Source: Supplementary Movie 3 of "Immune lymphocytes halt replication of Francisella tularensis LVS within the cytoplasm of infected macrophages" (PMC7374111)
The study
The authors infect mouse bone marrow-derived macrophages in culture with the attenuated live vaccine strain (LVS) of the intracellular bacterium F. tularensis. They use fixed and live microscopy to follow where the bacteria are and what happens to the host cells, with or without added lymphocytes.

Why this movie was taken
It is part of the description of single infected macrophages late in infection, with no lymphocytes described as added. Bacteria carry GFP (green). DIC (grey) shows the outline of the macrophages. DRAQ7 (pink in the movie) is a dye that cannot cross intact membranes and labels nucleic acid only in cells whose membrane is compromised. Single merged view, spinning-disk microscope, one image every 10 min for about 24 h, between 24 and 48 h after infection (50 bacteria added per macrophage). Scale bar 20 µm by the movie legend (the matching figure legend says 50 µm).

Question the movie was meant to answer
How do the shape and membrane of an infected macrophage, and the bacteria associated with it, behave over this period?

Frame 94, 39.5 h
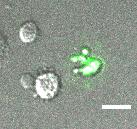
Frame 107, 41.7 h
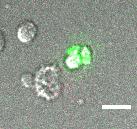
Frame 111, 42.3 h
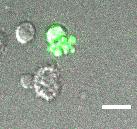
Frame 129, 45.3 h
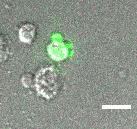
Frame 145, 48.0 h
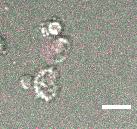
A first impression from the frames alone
One-step burst: lobes vanish, DRAQ7 enters and almost all GFP leaves within about half an hour. Seen: a lobed, GFP-filled cell at 45.3 h is a GFP-poor, DRAQ7-positive remnant by 45.8 h, with faint GFP spots well away from it. My earlier notes put DRAQ7 entry and GFP scatter in the same ten-minute step (45.5 h). Inference: lobes and body shared one membrane system, and a large opening let bacteria-sized cargo out, more than dye-sized pores would allow. The switch from hours of containment to near-total emptying suggests a threshold event such as gasdermin pores followed by membrane rupture, or mechanical tearing of a poorly attached cell. GFP could instead be lost from bacteria that lyse or leave focus.

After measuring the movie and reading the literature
Infected macrophage ruptures and empties its bacteria quickly
One macrophage packed with green bacteria lost its membrane barrier and shed about nine tenths of its visible green signal within about 20 to 30 minutes, an event the source paper already describes in words and in a figure.

What cannot be tested here comes first. No host membrane label, single-bacterium resolution or death-pathway marker exists, and frames are 10 min apart. Cause and mechanism are therefore untested.

What is seen is one event in one cell. At 45.3 h (frame 129) the macrophage is full of GFP bacteria and DRAQ7 negative. At frame 130 its nucleus is DRAQ7 positive and green patches lie up to 48 um away. Cell-associated green, in a fixed region without the nucleus, is down 62% at 10 min, 87% at 20 min and 92% at 30 min. Clipping at frame 129 makes these lower bounds. DRAQ7 was not hidden earlier by green: red minus blue is near background until frame 129, then jumps to 20. The first reader's half hour is right.

At frame 130 field-total green is 53,288 against 56,704 before, and it collapses only at 131. This favours bacteria being moved out before their light faded. The test is weak: earlier steps vary with an sd of 13.6%, and saturation hides some starting signal. The stronger evidence is the granular green far outside. Later fading fits dispersal from a thin optical section; ordinary Brownian spread is enough under an assumed diffusion coefficient.

Several measurements go against a clean, free burst. A faint green rim lasts about 50 min. One cloud holds 45% of the outside signal, and its DIC relief, 7.0 against 4.0 background, does not exclude thin membrane. The lobes were already drawing in by frame 129. So a bacteria-passable opening is well supported, a shared lobe and body interior is plausible, and gasdermin, NINJ1 or tearing are only suggestions.

Sudden scatter at death occurs in 3 of 3 events across the three movies, but dye and scatter in the same step, with no earlier dye, in 1 of 3. In Movie 1 dye leads by about 30 min; in Movie 2 flecks come first. Local GFP falls steeply in both, 81% in 30 min in Movie 1, but cells move and green gathers beside neighbouring nuclei. A bacteria-free neighbour died without green release.

The source paper already says this cell blebbed for hours, became DRAQ7 positive and spilled unaggregated bacteria. Fig. 3D ends on the emptied remnant. Rapid macrophage lysis with bacterial release is known for Pseudomonas, and pyroptotic lysis follows pores by minutes, too fast for this sampling. What remains new is a small amount of timing from three cells. The finding is real, ordinary and already reported.

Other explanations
These are not mutually exclusive, so the figures do not sum to one.
1. Bacteria lyse or lose GFP instead of leaving: as the whole cause about 3%, because granular green is seen far outside at 130; as part of the later loss it is untested.
2. The macrophage leaves focus: about 2%; its rim and nucleus stay visible and DRAQ7 rises in place. Released bacteria leaving focus is part of the best explanation.
3. A substantial share leaves in membrane blebs or aggregates: about 20%. For: one coherent cloud; Movie 2 has discrete aggregates just before break-up. Against: cloud DIC relief is 7.0, against 4.0 background and 21-30 in the lobed cell, but 7.0 is above background and the merge mixes colours, so thin membrane is not excluded.
4. Small dye pores first, rupture after: untested in Movie 3 (both fit within 10 min); Movie 1 shows dye about 30 min ahead. It is a stage before rupture rather than an alternative.
5. Mechanical tearing of a loosely attached cell as the trigger: about 15%, untested.

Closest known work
Nearest, opened: PMC7374111, the source itself, reports this very event in words and Fig. 3D. Left as new: only the time course and dye-to-scatter intervals for 3 events.
- PMC6586356 (passages read): macrophages with GFP Pseudomonas lyse within seconds, then bacteria seem released. Same kind of event; other bacterium, earlier, ExoS dependent.
- PMC5682879 (passages read): pyroptotic macrophages lyse several minutes after pores form. No bacterial cargo in what I read.
- PMC6294780 (passages read): blebs at rupture in toxin-triggered pyroptosis. Cites work on bacteria trapped in pyroptotic corpses, not opened.
- PMC10611922 (passages read): organelles retained in pyroptotic corpses; contrasts with the emptying here.
- PMC4786427 (passages read): LVS spreads by cell contact; cells unable to transfer bacteria are said to lyse after about 24 h and release them.
- PMC6282021 (passages read): review listing lytic exit routes.
- PMC5097160 (passages read): pyroptosis releases cytosolic Salmonella.
- PMC7304631 (abstract only): models Francisella release as rupture affecting all bacteria in a cell at once.

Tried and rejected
- Dye hidden under green: rejected; red minus blue at the nucleus is near background to frame 129, and the same measure finds the dead neighbour at frame 97 (26.2).
- Complete GFP loss without release: rejected by granular green outside at 130. Field-total conservation alone does not reject partial loss.
- Display jump, drift or focus loss: rejected.
- Released cloud as an intact thick bleb: disfavoured, not excluded.
- My own first claim that large local emptying does not repeat: withdrawn, since a check shows large local losses in Movies 1 and 2.
- A check areas included the scale bar, and a check red areas in Movie 2 carried a constant offset; a check masks it.
- Fragmentation of the bacteria-free upper-left neighbour at frame 133, about 30 min after the spill: not pursued; another neighbour fragmented at about 29 h with no spill.

